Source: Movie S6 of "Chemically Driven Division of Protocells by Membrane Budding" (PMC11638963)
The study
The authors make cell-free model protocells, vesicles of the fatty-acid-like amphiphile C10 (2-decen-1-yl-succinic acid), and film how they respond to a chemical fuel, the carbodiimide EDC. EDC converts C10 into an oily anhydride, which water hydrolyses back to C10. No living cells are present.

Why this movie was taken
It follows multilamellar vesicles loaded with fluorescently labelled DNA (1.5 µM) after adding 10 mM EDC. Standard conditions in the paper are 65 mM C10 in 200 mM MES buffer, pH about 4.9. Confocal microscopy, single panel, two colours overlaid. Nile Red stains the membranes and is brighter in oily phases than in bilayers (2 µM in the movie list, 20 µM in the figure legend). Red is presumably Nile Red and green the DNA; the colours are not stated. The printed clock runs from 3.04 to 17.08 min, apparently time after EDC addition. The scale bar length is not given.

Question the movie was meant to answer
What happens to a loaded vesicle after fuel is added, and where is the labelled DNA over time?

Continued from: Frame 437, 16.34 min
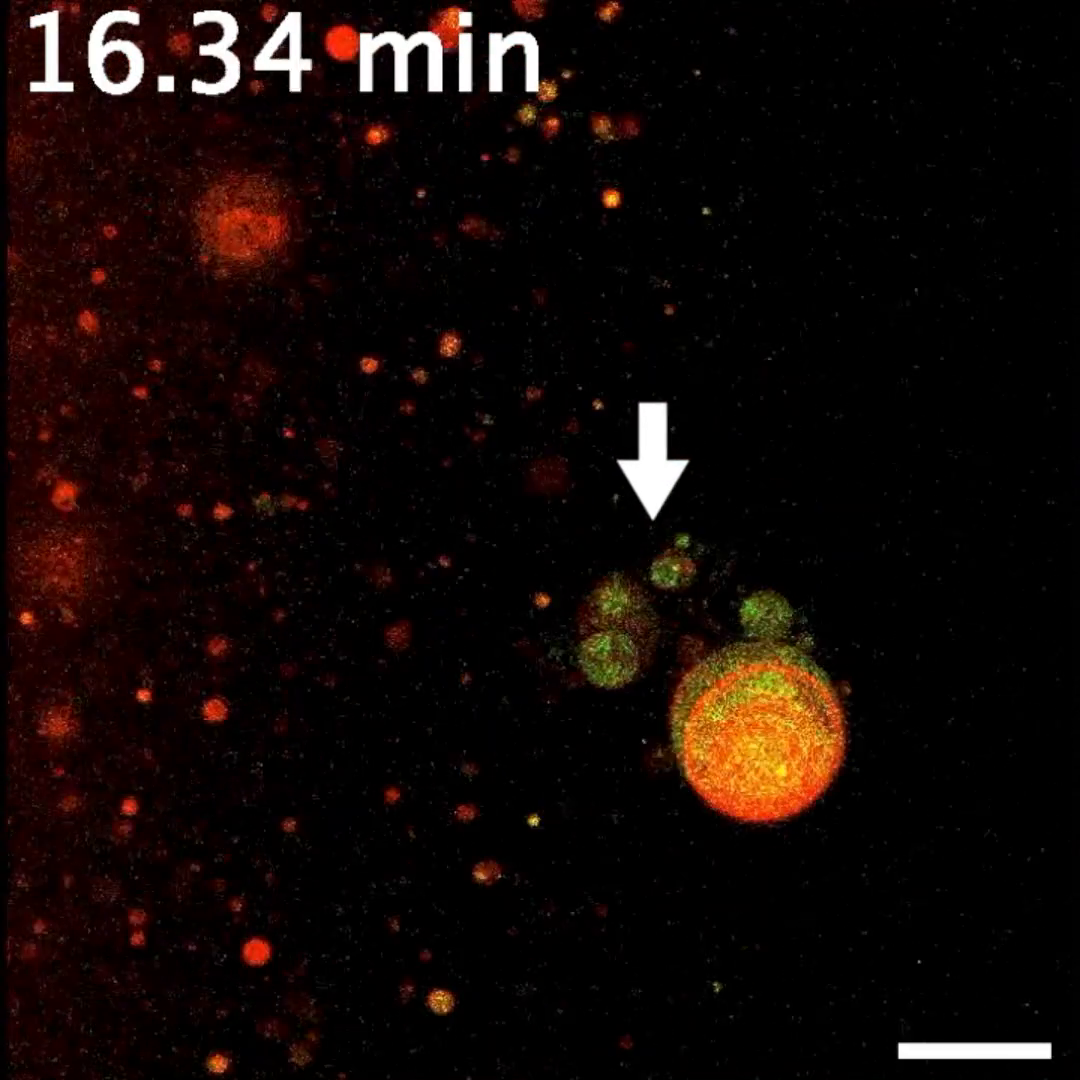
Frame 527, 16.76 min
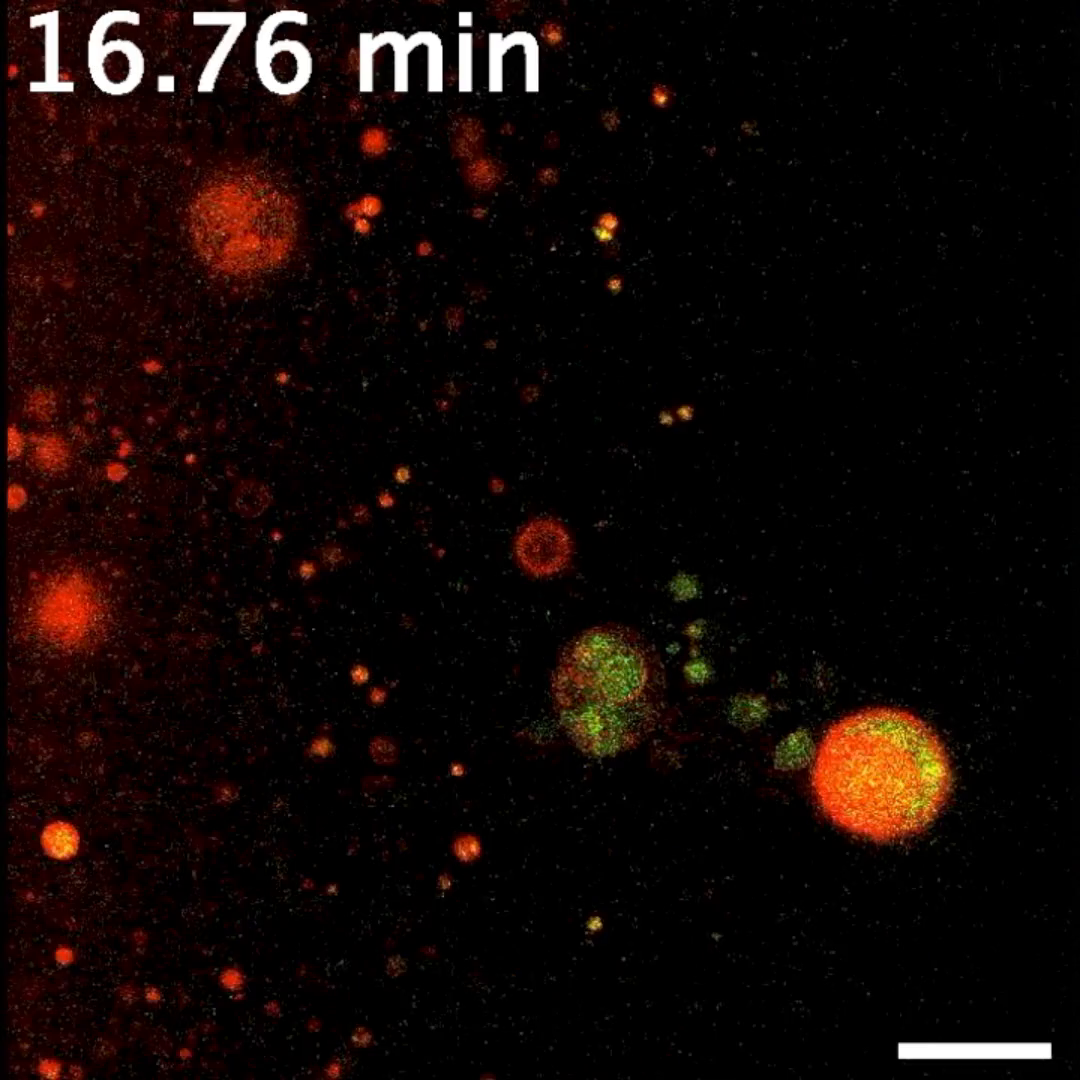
The division now becomes a real separation: the multilamellar stack moves away from its thin-walled daughter, and the distance between their centres grows by roughly 60%. Several small DNA-carrying daughters are strung along the widening gap. Uneven flow probably pulls them apart once C10 membrane no longer holds them, though faint Nile Red-stained material could still tether some. The thin-walled daughter holds several DNA-rich compartments inside one rounded envelope, so it is itself a loaded multi-compartment vesicle.

Near 16.5 min the daughters almost vanish while the parent reaches its widest section with crisp nested lamellae, then they return by 16.72 as it narrows. Parent and daughters therefore sit at different heights, and no single slice counts them all. Even at its widest, the parent is about 13% narrower than at 13.5–14.4, so it has probably lost material by shedding or conversion of C10, unless no slice reached its middle.

The stack still carries DNA, but at 16.76 its layer lies mainly away from the daughters, from turning or from shedding on the near side. A DNA-bright bulge there at 16.72 is followed within seconds by a round daughter at its edge, while another fades, so release and focus are hard to separate. No DNA cloud spreads into the bath.

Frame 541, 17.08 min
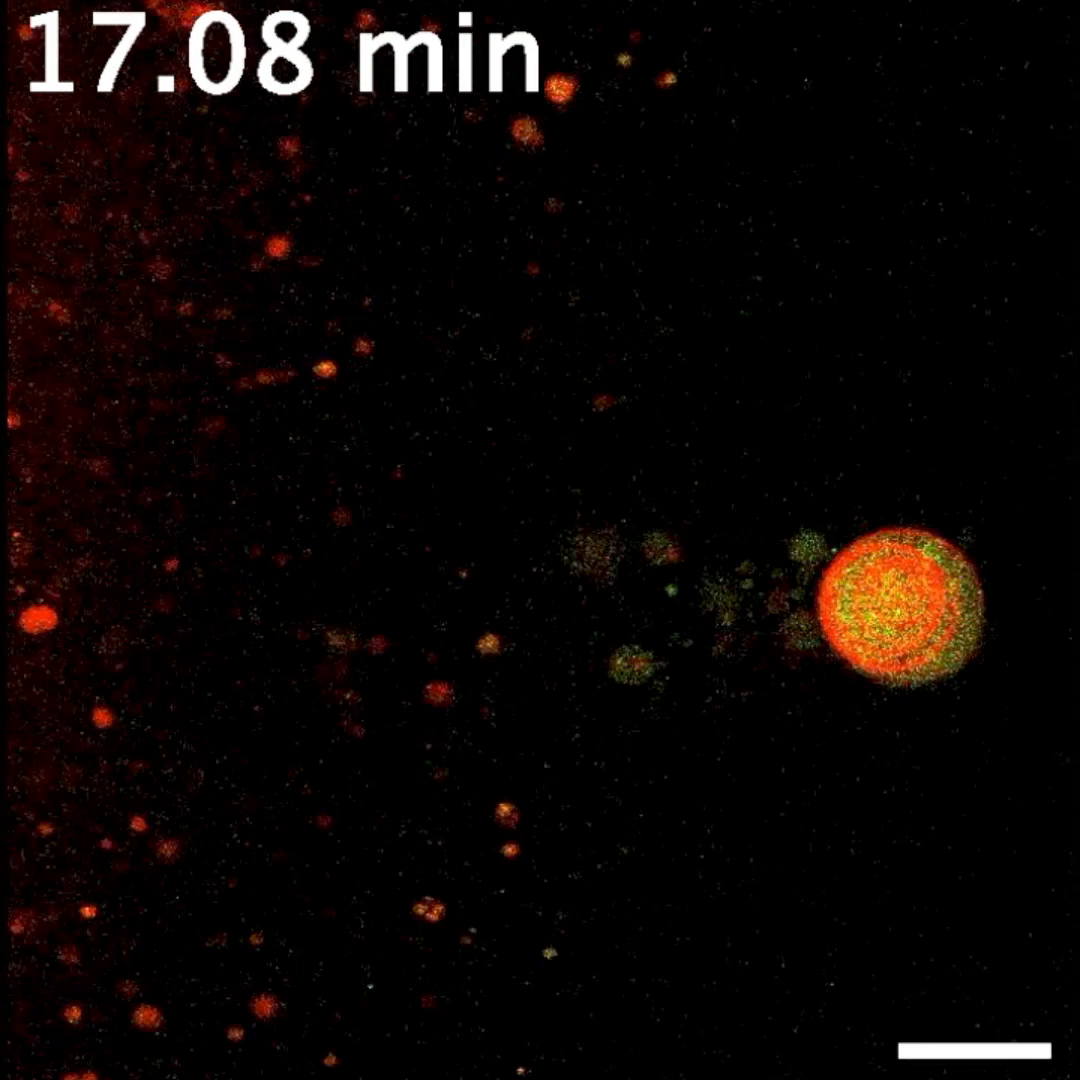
The divided system ends with its DNA split between a still-multilamellar parent and a trail of small daughters. The parent's section narrows to 16.90 min, then widens by about half by 17.00, revealing nested lamellae with DNA between them and a DNA-filled crescent under a thin outer membrane. Large neighbours blur out over the same period, so this is a new slice rather than regrowth. It shows that division removed outer compartments without dismantling the stack.

Separation has slowed: the thin-walled daughter stays almost equally far from the parent to 16.90, then leaves only a faint patch, probably from focus rather than rupture. The small daughters keep their arrangement as the whole field shifts together after 17.00, so they may be loosely tethered or simply co-drifting.

DNA shows no spread into the bath, though dilute leakage could go unseen. Fuel-driven weakening and remodelling of C10 membrane probably allowed preformed compartments to escape; without an unfuelled control, shear alone cannot be excluded.

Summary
C10 bilayers form nested shells that hold DNA in the water between them. EDC turns C10 into anhydride oil, and hydrolysis returns it. Under standard conditions, 10 mM EDC could convert at most about 15% of 65 mM C10 one-to-one, so much of the membrane should survive.

From 3.04 to about 10.6 min, the vesicle looked closed, with DNA between its lamellae and in a subdivided outer water space. Much apparent remodelling, including the stack's disappearance and return near 12–13 min, was rotation or a moving optical slice. By 12.30, rounded DNA-loaded bodies lay outside the stack where a smooth crescent had been, and near 12.9 one sat clearly apart. By 13.48 most of the outer space had left the middle slice. Between 15.50 and 15.60 the remaining outer envelope opened and its DNA-rich compartments emerged as small vesicles; another probably emerged near 16.20. By 16.76 the parent was moving away from its daughters, and at 17.08 it remained multilamellar. Smooth, Nile Red-filled neighbours, clearest at 15.46, are probably anhydride droplets, but the loaded vesicle never visibly filled with oil.

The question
Partly answered. After fuel, the loaded vesicle persists for about nine minutes of filming, then sheds DNA-loaded bodies, probably from 12.3 and clearly from 15.6, leaving a multilamellar parent and several small daughters. Its labelled DNA sits between lamellae and in pockets (3.04, 5.64), also in the outer space (10.42), then in rounded compartments (12.30, 15.46), and finally in both parent and daughters (17.08). The steps at 15.50–15.60 and 16.76 show division best.

No DNA cloud reaches the bath, but dilute leakage could be missed, so full retention is unproven. With no pre-fuel frame, unfuelled control or depth series, this movie cannot show that fuel caused division, or whether all daughters are fully detached. Another movie of the study at 10 mM EDC (S5) also shows thin membranes at a multilamellar vesicle's surface, and S3 shows daughters forming there, so shedding is not unique to this vesicle. S1, at 23 mM, shows a far more destructive change. The movies I compared lack an unfuelled control.

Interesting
First, the daughters look thin-walled and DNA-rich, while the parent keeps the dense stack. Division may release preformed inner compartments rather than pinch the parent in two. Membrane-bound spaces with DNA were already present at 3.58. I am moderately sure. Fast z-stacks of fuelled and unfuelled vesicles, with and without flow, would test this.

Second, the parent's widest section falls by about a fifth between 6.4 and 16.5 min, and begins narrowing before any daughter is clear. C10 conversion, shedding of outer lamellae, or slices that no longer reach the middle could each contribute. Volume from z-stacks, followed through complete hydrolysis, would separate them.

Third, neighbouring compartments hold very different amounts of DNA, including one nearly empty at 3.04, so daughters could inherit unequal cargo. The unevenness is clear; its origin is not. Bleaching single compartments and watching recovery would show whether DNA exchanges between them, and a pre-fuel stack would show whether the unevenness came first.

